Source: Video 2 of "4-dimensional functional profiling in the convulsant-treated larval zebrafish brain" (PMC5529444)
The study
The authors image neural activity across the brains of living zebrafish larvae, 4 days post fertilisation, given one of four convulsant drugs with different molecular targets, and compare activity between drugs and brain regions.

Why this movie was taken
It is an example from the wide-field fluorescence recordings used for range finding before light sheet imaging. One larva, immobilised with tubocurarine and mounted in agarose, is filmed with a 10x objective under constant 490 nm light. Neurons throughout the brain express the cytoplasmic calcium sensor GCaMP6s (elavl3:GCaMP6s), which brightens when calcium rises with neural activity. The supplement gives the treatment as 5 mM pentylenetetrazole (PTZ), a GABA-A receptor antagonist; one passage of the main text instead cites this video for 4-aminopyridine, a potassium channel blocker, so the drug is not fully certain. Single panel; the blue and green appear to be a pseudo-colour scale of one signal, but no key is given. Frame interval and scale are not stated.

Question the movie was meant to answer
How does GCaMP6s fluorescence behave over time and across the brain in a larva treated with this drug?

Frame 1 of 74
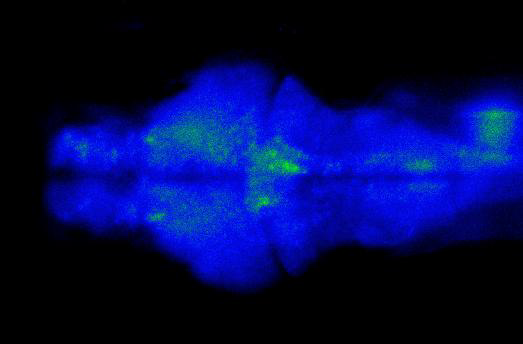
This is the brain of a living 4-day zebrafish larva seen from above: paired forebrain lobes at the front, then the broad optic tecta of the midbrain, the cerebellum behind the midbrain-hindbrain boundary, and the hindbrain tapering toward the spinal cord. Its neurons carry GCaMP6s, so fluorescence tracks calcium entering as they fire, pooled over many cells and depths in wide-field. Normally, GABA opens chloride channels through GABA-A receptors and curbs excitation, keeping activity local and brief. PTZ, the probable drug, blocks those receptors; 4-aminopyridine, the alternative, would instead slow repolarisation and boost transmitter release. Either should make it easier for excitation to recruit neighbouring circuits. Tubocurarine blocks neuromuscular transmission, so central discharge can proceed without moving the body.

At this moment the brain is not in a generalised discharge. Most of it sits at low GCaMP6s signal, with higher signal in the medial tecta, small paired spots at their front edges, and most strongly near the midline at the tectal-cerebellar junction. Weaker patches flank the hindbrain midline, and one lies at the caudal end. The brighter patches could reflect ongoing activity, or simply denser or thicker labelled tissue; one frame cannot separate these, or show whether the drug has acted yet.

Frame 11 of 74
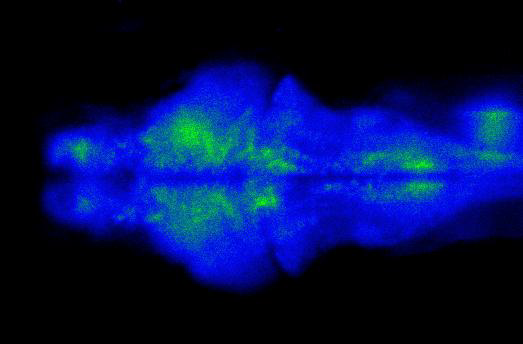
Neurons in several brain regions have just become active together, but briefly and without a generalised discharge. GCaMP6s signal rose in the tecta, forebrain and paired medial hindbrain patches, sank back, then rose again, this time higher in the tecta and hindbrain but not in the forebrain. This reversibility shows that these patches contain calcium activity, not just denser labelling; the caudal patch barely changes and may be mostly static fluorescence.

The tectal-cerebellar junction follows a different course. Its cells on one side were brightest while the tecta were quiet, then dimmed as the tecta brightened and the opposite cluster recovered, so the whole brain is not locked to one rhythm. The near-mirror rises in tecta and hindbrain suggest commissural links or shared input, although one tectum is stronger.

Weakened inhibition or prolonged spikes could favour such co-recruitment. However, in untreated larvae the tectum, cerebellum and medulla also brighten together with swimming while the telencephalon runs more independently (PMC5465210), so these bouts could be ordinary swim commands that the paralysed muscles cannot carry out. The lateral tecta remain low, so recruitment is still partial.

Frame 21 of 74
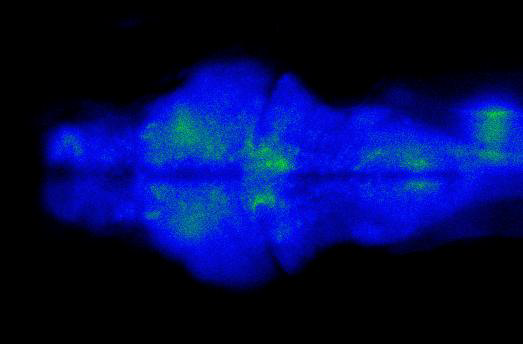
The tecta and medial hindbrain continue to discharge in short, repeated bouts, and the one at frame 20 is the strongest and widest so far. After the frame 11 peak their GCaMP6s signal collapsed and rebounded at frames 14 and 17. Then, for a single frame, the paired hindbrain columns surged, together with both tecta, both junction clusters, the cerebellum and the spinal continuation. By frame 21 almost all of that rise is gone, so excitation has not built up steadily. The caudal patch stays nearly constant even through this surge, which argues against lamp flicker and supports its being mostly static.

The hindbrain outshone the tecta in that bout and signal ran toward the spinal cord, so it may have been a strong swim or escape command in a paralysed animal, or a first brief convulsant discharge; nothing here reports motor output.

Neurons at the tectal-cerebellar junction remain bright even when the tecta and hindbrain fall quiet, especially on one side. This region probably has more sustained firing or its own drive, although dense labelling may add to its baseline. The forebrain joins only weakly, and mainly in one lobe.

Something still terminates each bout, perhaps residual inhibition, potassium currents or synaptic depression; calcium signal alone cannot distinguish them.

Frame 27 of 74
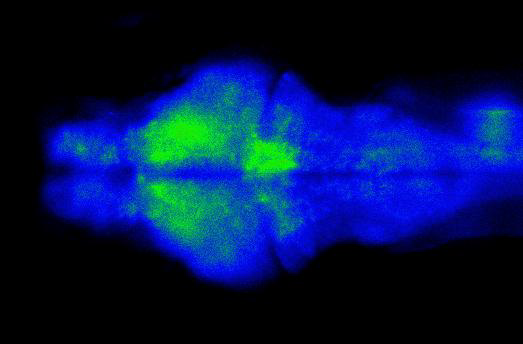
Excitation is now building in the midbrain rather than collapsing after each bout. Tectal GCaMP6s signal holds for two frames, then climbs frame after frame, with the largest step in the latest one. Both tecta join and the signal spreads into more lateral tissue, though one side stays stronger. The junction cluster on that same side intensifies with it, while its opposite partner fades and only weakly recovers, so this drive is lateralised. The forebrain lobe on the stronger side is also more active.

The medial hindbrain instead stays quiet, uncoupled from the tecta it had risen with up to frame 20. This is therefore regional recruitment, not a whole-brain seizure. Recurrent tectal excitation that outruns inhibition would fit, and calcium summing across repeated spikes in this slow sensor would steepen the climb; neither identifies the drug.

The caudal patch fades slightly and gradually, a course that need not involve neurons: bleaching or a small change in focus would do.

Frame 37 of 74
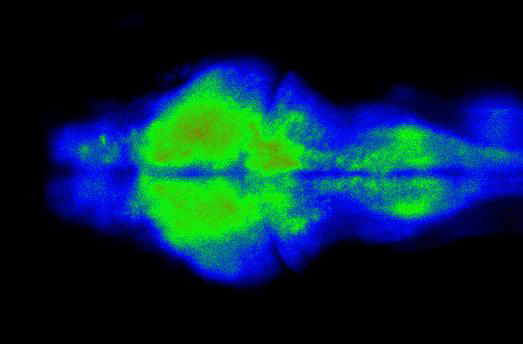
Excitation has broken out of the midbrain into the widest discharge so far. Tectal GCaMP6s signal first slipped back, then rebuilt past its frame 27 level, with both tecta surging at frame 33 while the hindbrain stayed quiet. The stronger tectum and its junction cluster then held that raised level, while activity in the opposite tectum came and went locally. By the latest frame the central parts of both tecta surge, with the junction, cerebellum on both sides and medial hindbrain. Near-mirror foci light up in the caudal hindbrain, and signal continues toward the spinal cord. Hindbrain signal is no higher than at frame 20, so what is new is that the midbrain now fires strongly at the same moment.

The abrupt jump suggests a recruitment threshold: a hyperexcitable tectal-junction network probably fired strongly enough to engage commissural and descending pathways, though a shared drive is possible and the order of recruitment is unresolved. Frame 33 shows that a large bilateral tectal burst does not always suffice. The forebrain barely joins, so this is seizure-like but not whole-brain.

The caudal patch does not brighten as the neighbouring hindbrain surges, so it probably does not report hindbrain firing.

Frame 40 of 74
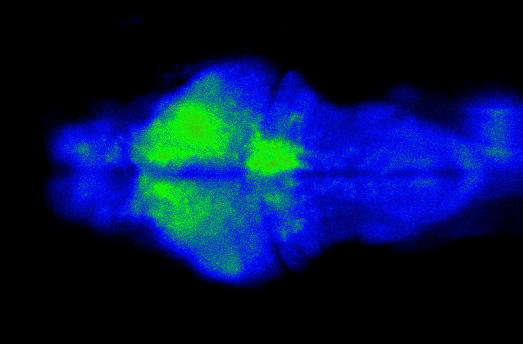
The widespread discharge has ended, and activity has shrunk back to the midbrain network that was active before it. Within one frame the medial and caudal hindbrain lose nearly all their raised GCaMP6s signal, the cerebellum falls sharply, and neither hindbrain nor cerebellum is re-engaged. Descending recruitment was therefore brief, perhaps because hindbrain neurons fire only while their input exceeds threshold.

Both tecta and the stronger-side junction cluster also drop within that frame, but only to about the raised level they held before the discharge, so the extra firing stopped while the background drive continued. All three then rebound together at frame 39 and fall again. Those rebounds cannot be passive decay, so midbrain neurons fired anew without carrying the hindbrain along. A small patch at the weaker tectum's caudolateral edge is now active while the rest quiets, so recruitment is local again.

The caudal patch is little changed as the hindbrain falls silent, as expected if it does not follow hindbrain discharge.

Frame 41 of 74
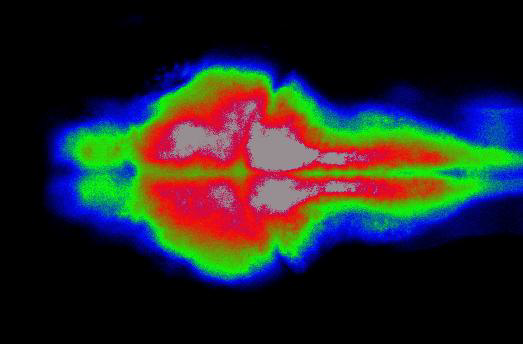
The whole brain has now erupted into a synchronous, seizure-like discharge, far stronger than the one at frame 37. Within one frame, neurons in both tecta, the junction, the cerebellum and the medial hindbrain go from low or moderate GCaMP6s signal to near the top of the scale, and activity runs into the spinal cord. Both forebrain lobes, which barely joined before, are recruited too, though more weakly.

The previously active tectum and its junction cluster remain strongest, so this lateralised network may be the trigger. However, its signal was fading just beforehand and the order of recruitment is unresolved; a shared drive is equally possible. The nearly quiet opposite junction cluster and paired hindbrain columns ignite together, suggesting that commissural and longitudinal pathways carry excitation once local restraint fails. Blocked GABA-A inhibition would fit, but so would 4-aminopyridine.

The caudal patch does not rise, ruling out a lamp surge and favouring mostly non-neuronal fluorescence there. Scattered light may exaggerate the lateral spread.

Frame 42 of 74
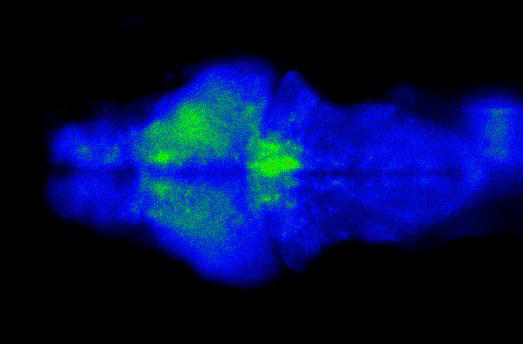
The whole-brain discharge has stopped as abruptly as it began. Within one frame, GCaMP6s signal collapses throughout the brain: the hindbrain columns, cerebellum and spinal continuation become nearly quiet, while the forebrain keeps only faint foci, mainly in the lobe on the stronger side. The lateralised midbrain network stays active, with residual signal in the stronger tectum, its junction cluster and the paired medial spots at the front of the tecta.

Both junction clusters and part of the medial hindbrain had reached the top of the scale, yet they fall to very different levels. This weakens slow calcium clearance as the explanation for the persistent asymmetry and favours continued local firing, although clipping hides the true peaks.

Synchronous firing probably ended through potassium currents, synaptic depression or remaining inhibition. Because GCaMP6s typically takes around a second or more to decay, such a fall suggests widely spaced frames, so apparently simultaneous recruitment could conceal rapid propagation.

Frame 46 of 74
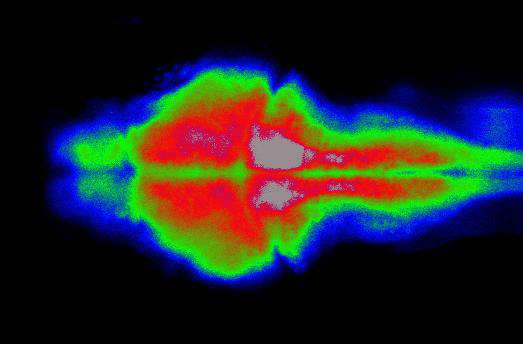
A second whole-brain, seizure-like discharge has struck only five frames after the last, in nearly the same pattern: both junction clusters reach the top of the scale, with the tecta, cerebellum, paired hindbrain columns and spinal continuation all recruited, and the forebrain joining more weakly. This recurrence suggests a circuit that can quickly reset and reignite.

Recovery was uneven. Both tecta fired again within one frame and stayed active for another, while the hindbrain showed only faint paired foci and then fell quiet. This partial bout then faded, and the discharge erupted from that lower tectal signal. As signal also fell before frame 41, my frame 37 idea that building tectal activity reaches a recruitment threshold looks too simple. The stronger-side junction cluster stayed active throughout, making it a better trigger candidate, though unproven. Recovery from synaptic depression or potassium-current braking may restore the hindbrain's readiness, under either drug.

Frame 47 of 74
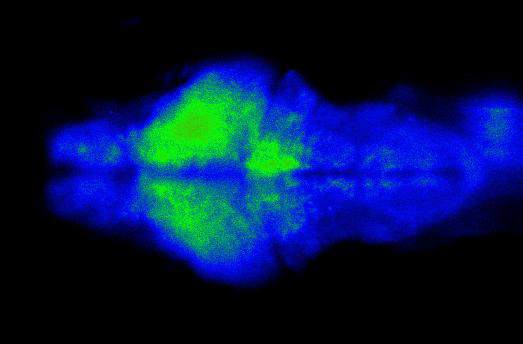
The second whole-brain discharge has ended within one frame, and activity has again contracted to the midbrain, so the two events share a termination pattern as well as a recruitment pattern. GCaMP6s signal collapses in the cerebellum, spinal continuation and hindbrain columns, leaving only faint foci beside the hindbrain midline. The forebrain keeps a few weak spots, mainly in the lobe on the stronger side.

Both tecta retain broad signal, highest in the stronger one, along with its junction cluster, and both stay brighter than just before the discharge. The opposite junction cluster outshone its tectum at the peak but is now dimmer than it. Uniform passive calcium decay would not reverse that order, so tectal neurons probably kept firing or had already restarted, although regional differences in calcium clearance could contribute. Hindbrain circuits may simply be refractory, or lack sufficient drive.

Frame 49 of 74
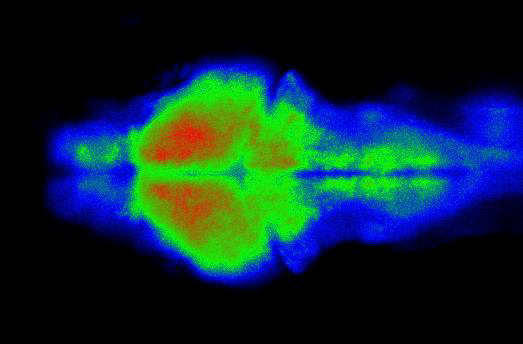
Another widespread, seizure-like discharge has started only three frames after the last, but this one is dominated by the midbrain. The tecta rekindled first: GCaMP6s signal rose in both at frame 48, including a caudolateral patch on the weaker side, while the hindbrain stayed quiet. That rise supports renewed tectal firing over residual calcium. By frame 49 both tecta surge, and the junction, medial cerebellum and paired hindbrain columns join; the forebrain remains weaker, mainly in one lobe.

My frame 46 correction went too far: rising tectal activity can precede recruitment, though it is not always required. The tecta also now look as plausible a trigger as the junction cluster, which strengthened only slightly beforehand.

Both junction clusters and the hindbrain stay below their levels at frames 41 and 46; the hindbrain reaches about what it did at frame 37. Hindbrain circuits are therefore excitable again, but perhaps incompletely recovered from synaptic depression or potassium-current braking, or driven less strongly through the junction. Alternatively, this frame may catch a different phase of the same spreading event.

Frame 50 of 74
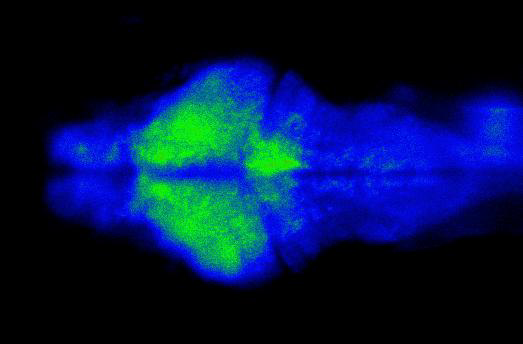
The latest widespread discharge has ended within one frame, and activity has again contracted to the midbrain. GCaMP6s signal nearly disappears from the hindbrain columns, leaving faint paired foci, and the cerebellum keeps only small lateral patches. Because this discharge was weaker than the previous two yet ended just as abruptly, termination probably does not require maximal firing. Potassium currents, synaptic depression or remaining inhibition may stop the hindbrain early, or it may simply lose its midbrain drive.

Both tecta dim but stay active, and the ranking of sites changes. The stronger-side junction cluster, outshone by its tectum at frame 49, now rivals it, while its opposite partner fades much further. In the weaker tectum, the brightest site shifts from the front to the caudolateral patch that was active at frames 40 and 48. Uniform calcium decay would not reorder these sites, so local firing probably persists, although clearance may differ between regions.

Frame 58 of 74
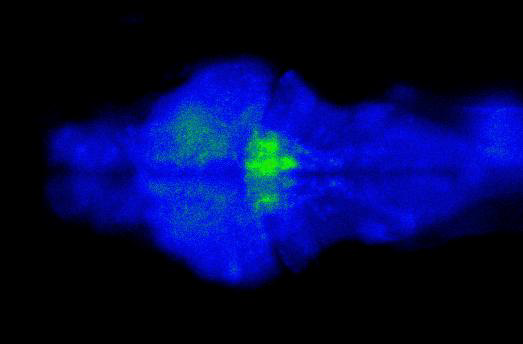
The midbrain has cycled repeatedly between large, tectum-dominated discharges and near silence. Tectal GCaMP6s signal rose at frame 51, then at frame 52 dropped sharply in both tecta, with forebrain and hindbrain falling too. The tecta recovered at once, surged at frame 54, fell, and surged less strongly at frame 57. Both surges recruited the medial hindbrain columns only modestly and the forebrain weakly, so excitation was still spreading poorly beyond the midbrain.

By frame 58 both tecta collapse again, now close to their quiet level at the start of the movie, and the forebrain and hindbrain foci largely vanish. This shows calcium can clear from tectal neurons within one frame interval, supporting continued firing as the source of their earlier lingering signal. Potassium currents, synaptic depression or loss of a shared drive could have silenced them; that the whole brain dips together favours something shared.

The junction clusters alone stay bright, at frame 52 on the stronger side and at frame 58 also at a focus on the usually weaker side, although both dim from their peaks. They probably have their own drive, though brightness there did not keep the tecta firing.

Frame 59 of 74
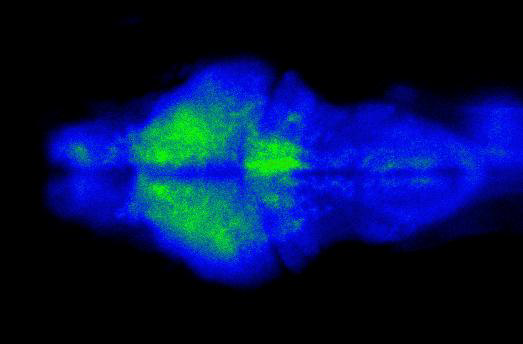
Both tecta have reignited within one frame of falling almost silent, so the pause at frame 58 was not lasting exhaustion. GCaMP6s signal jumps across both lobes, again including the paired medial spots at their front edges and the caudolateral patch on the weaker side. Their repeated return suggests that the same tectal assemblies are re-engaged, probably through recurrent connections. Such quick recovery makes prolonged synaptic depletion less likely as the brake, and fits briefer potassium currents, remaining inhibition or a drive that lapsed and returned.

The stronger-side junction cluster stayed bright through the silence and could have seeded this burst, though the order is unresolved. Its opposite partner dims as the adjacent tectum surges, so that cluster's signal does not simply follow tectal firing.

Spread beyond the midbrain remains limited: small, nearly mirror-image cerebellar foci and faint paired medial hindbrain columns appear, while the forebrain joins mainly in the stronger-side lobe. This is another tectum-dominated discharge, and it does not distinguish the drugs.

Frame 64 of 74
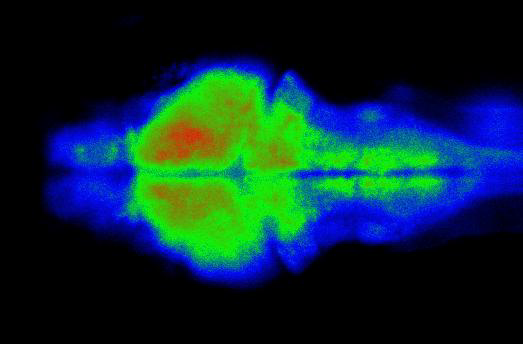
Excitation has escaped the midbrain again, in a widespread seizure-like discharge that built over three frames. The tectal burst first peaked at frame 60 with little hindbrain response, then collapsed to near silence at frame 61. Both tecta reignited at frame 62 and strengthened at 63, with the medial hindbrain columns weakly active. By 64 GCaMP6s signal surged through lateral tectum, junction, cerebellum, paired hindbrain columns and toward the spinal cord; the forebrain stayed weak.

Tectal signal at 60 and 63 was broadly similar, yet only the second burst spread. Tectal intensity alone therefore does not determine escape; hindbrain readiness, stronger junction drive or the timing of inhibition may matter, under either drug.

The stronger tectum now outshines its junction cluster, reversing the ranking at frames 41 and 46, so recruitment follows no fixed template. At frame 61 the weaker-side junction focus brightened as the tecta fell silent, then dimmed when they reignited. At frame 58 it had instead fallen with the tecta, only less steeply, so one clear case of opposite behaviour does not establish alternation.

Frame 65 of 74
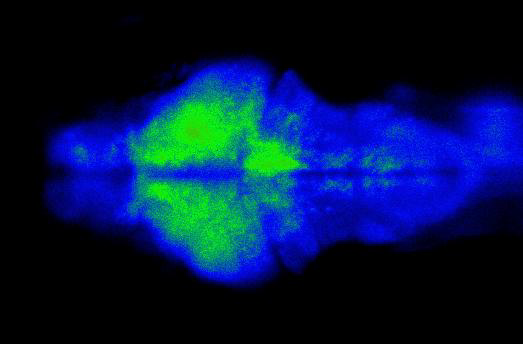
The widespread discharge has ended within one frame, although it took three frames to build, and activity has again contracted to the midbrain. GCaMP6s signal falls steeply in the cerebellum and spinal continuation, leaving faint paired foci in the medial hindbrain and weak spots in the stronger-side forebrain lobe. Recruitment varies between events, but this retreat closely repeats frame 50, so termination looks more stereotyped than onset. A shared brake such as potassium currents, or loss of midbrain drive to the hindbrain, could explain it under either drug.

Both tecta dim but stay active, including their front medial spots and the weaker side's caudolateral patch. The stronger-side junction cluster declines less than its tectum and now rivals it, while its partner fades much further. Since the tecta cleared almost completely at frames 58 and 61, continued firing probably contributes to this residue, although a larger calcium load could prolong it.

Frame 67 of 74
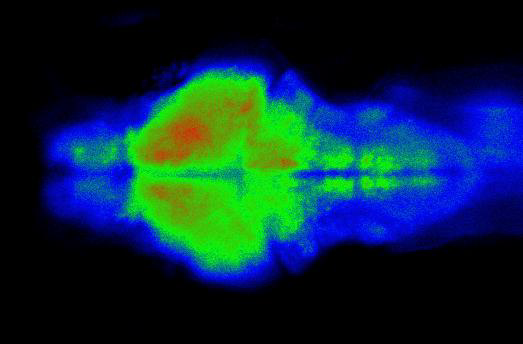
The midbrain has launched another widespread, seizure-like discharge, and this time the stronger side rebuilds first. At frame 66 GCaMP6s signal rises slightly in the stronger tectum, extending to its caudal edge, and at the caudal tip of its junction cluster, while the weaker tectum's caudolateral patch fades. Passive calcium decay cannot produce that rise, so the activity left after frame 65 included renewed firing, at least on the stronger side.

One frame later both tecta surge, with the junction, medial cerebellum and paired hindbrain columns; small near-mirror lateral hindbrain foci light up as they did at frame 64, and both forebrain lobes brighten weakly. This lead favours a stronger-side tectal-junction trigger with commissural spread, although a shared drive that excites that side sooner would look the same.

The hindbrain joins only three frames after its last recruitment, so any refractoriness is brief. Little signal continues toward the spinal cord, perhaps because descending circuits are incompletely recovered or weakly driven. Neither drug is distinguished.

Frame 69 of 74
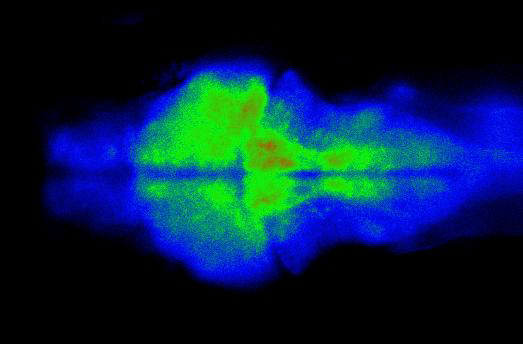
Excitation is moving through the brain rather than stopping everywhere at once: first between the tecta and into the caudal hindbrain, then back into the junction and rostral hindbrain. At frame 68 the stronger tectum eases while its partner intensifies, briefly outshining it. This extends the earlier stronger-side lead and fits commissural relay, though a delayed shared drive would also work. The caudal hindbrain and spinal continuation brighten too, but so does the caudal patch, so part of that rise may not be neuronal. By frame 69 both tecta fall, especially rostrally and on the weaker side, and the forebrain fades. The stronger tectum stays active mainly at its caudal edge, while the junction clusters brighten slightly and the rostral hindbrain columns strongly.

Slow calcium decay cannot produce these rises, so hindbrain neurons, and probably junction neurons, are firing anew as tectal signal falls. The columns' beaded pattern gives way to smoother, more rostral foci. These could be a different, perhaps deeper, population, or the larva may have shifted in focus, since the tissue beside the hindbrain has also brightened since frame 67. My frame 65 view of stereotyped termination was too firm: this event outlasts one frame and does not retreat to the midbrain. Falling tectal activity does not necessarily silence the hindbrain, suggesting regional brakes or independent drive.

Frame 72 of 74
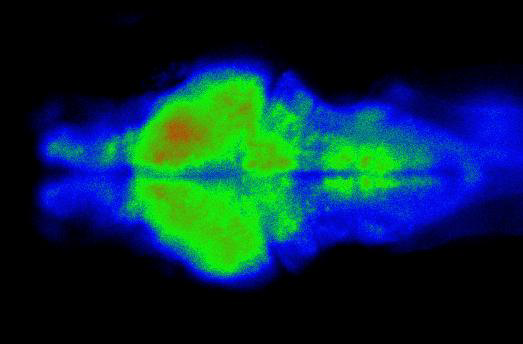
The midbrain has reset and fired another large, tectum-dominated discharge. At frame 70 GCaMP6s signal collapses in both tecta and the weaker-side junction cluster, but the hindbrain falls only partway: diffuse signal, mostly on the stronger side, persists through frame 71, well above its level between earlier discharges. Hindbrain neurons may have stayed active after the tecta stopped. However, the front of the head now extends further forward, so the larva has probably tilted slightly, and that could also bring different hindbrain tissue into view. The same shift clouds the brightening of both forebrain lobes, which cannot be read as firing with confidence.

A focus in the rostral half of the stronger tectum and the medial part of its junction cluster persist. The focus outlasts the caudal edge that had been brighter, so uniform calcium decay cannot explain it; local firing probably continues. Tectal activity then broadens slightly and surges on both sides by frame 72, peaking close to that focus. This makes it a candidate seed, alongside the junction, though much the same region has peaked in most earlier bursts and may simply be the most excitable or densest tissue.

Cerebellar foci join moderately and the beaded hindbrain columns return. The weaker-side junction cluster responds less than its tectum, so recurrent recruitment does not reproduce one fixed pathway.

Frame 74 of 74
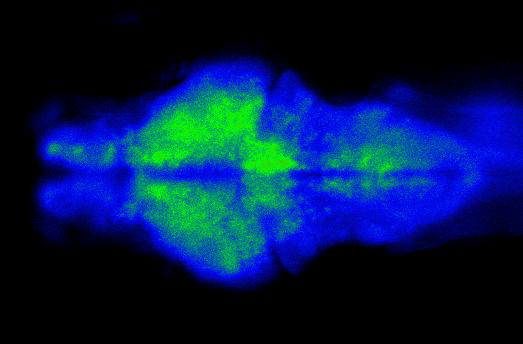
The last tectum-dominated discharge is winding down in stages, as local assemblies fall silent at different times. At frame 73 GCaMP6s signal drops across most of both tecta, but a compact rostrolateral focus in the weaker tectum brightens slightly, roughly mirroring the stronger side's fading rostral focus. Passive calcium decay cannot produce a rise, so these neurons probably fired late, perhaps through a commissural relay. By frame 74 both foci have faded without igniting another burst, so the rostral tectum I proposed as a seed at frame 72 can be active without triggering one.

The stronger-side junction cluster again outlasts the tecta, while cerebellum and hindbrain columns fade and small foci in the stronger-side forebrain lobe brighten slightly.

The movie therefore ends between discharges: recurrent, lateralised midbrain activity that only sometimes recruits the whole brain. The same paper's untreated larva shows only low, brief activity, strongest in the forebrain, so this degree of excitability is probably the drug's doing. Its 4-aminopyridine larva is led by the cerebellum and lateral hindbrain and ends in sustained brain-wide signal, which differs from the repeated midbrain resets here and fits the supplement's PTZ label. With one larva per drug this supports, but does not prove, the target.

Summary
Brain circuits keep excitation local by balancing recurrent and commissural excitation against GABAergic inhibition and potassium currents. A convulsant should tilt that balance, and GCaMP6s reports the resulting calcium entry. Early in the movie (frames 1-27), neurons in the tecta, tectal-cerebellar junction and hindbrain fired in brief, partial bouts. The strongest, at frame 20, was hindbrain-dominated, lasted one frame and ran toward the cord. Midbrain activity then built up, and at frame 37 it was joined by cerebellum and hindbrain. Near-synchronous discharges reaching the forebrain and spinal continuation struck at frames 41 and 46. Tectum-led widespread events followed at 49, 64 and 67, with weaker forebrain involvement and less consistent spread toward the cord. Between them, bursts at 54, 57, 59-60 and 72 were dominated by the tecta. Most widespread events collapsed within one frame and activity contracted to the midbrain. The event at 67 instead passed into the rostral hindbrain at 69, and raised hindbrain signal persisted at 70-71, though a small tilt of the larva may contribute. One tectum and its junction cluster usually dominated. Tectal signal fell sharply at 52 and cleared almost completely at 58 and 61, so activity was episodic, and the movie ends as another burst fades. Intervals in seconds are unknown.

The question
In this larva, GCaMP6s fluorescence rises in repeated, abrupt, reversible surges, which become larger and more widespread from frame 37 onward. The tecta and junction show the strongest and most persistent signal. The medial hindbrain and cerebellum join intermittently, and the forebrain is generally weaker. Frames 20 and 37 show the first wide bouts, 41 and 46 the broadest, 49 and 64 the tectum-weighted ones, and 42, 52, 58 and 61 the collapses.

The paper's companion movies help with attribution, if display scaling is shared. Its untreated larva has only low, brief bouts, strongest in the forebrain, and never a whole-brain discharge, so a drug effect is likely here. Its 4-aminopyridine larva also discharges abruptly, but is led by cerebellum and lateral hindbrain and passes into sustained brain-wide signal. The repeated midbrain resets here therefore fit the PTZ label better. Other work likewise reports recurrent generalised events under PTZ but low-amplitude cerebellar and hindbrain transients under 4-aminopyridine (PMC6424556), and a caudal excess over the telencephalon under PTZ (PMC5465210). With one larva per condition and no marked drug onset this remains suggestive. Wide-field blur, clipping and coarse sampling also leave depth, true peaks and recruitment order unresolved.

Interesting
First, the stronger-side junction cluster often outlasts the tecta, most clearly at frames 52 and 58, and is brighter than its partner in every frame. In the companion untreated and strychnine larvae the opposite side is usually the brighter, so sidedness may be an individual trait rather than a product of the drug. It could be a lateralised pacemaker or simply a tonically active or densely labelled nucleus. I am confident of the persistence but unsure of its role. Compare sides across larvae before and after drug with fast light-sheet imaging, then ablate or optogenetically silence the cluster.

Second, similar tectal bursts spread widely after 63 but not after 60, and a large bilateral tectal burst at 33 left the hindbrain quiet. Hindbrain readiness or junction drive may gate escape. I am moderately sure that tectal intensity alone is insufficient. Stimulate the tectum at set delays after a discharge while recording hindbrain voltage or calcium.

Third, large events did not obviously begin in the forebrain, which was weak in most of them, whereas fast imaging of PTZ seizures found spread from anterior to posterior, starting in the telencephalon (PMC6424556). Coarse sampling could hide a brief forebrain lead, or a lower effective dose could leave the midbrain in charge. I have low confidence either way. Record the same larva at 20 frames per second or faster across a range of PTZ doses, and silence the pallium to see whether events still start.

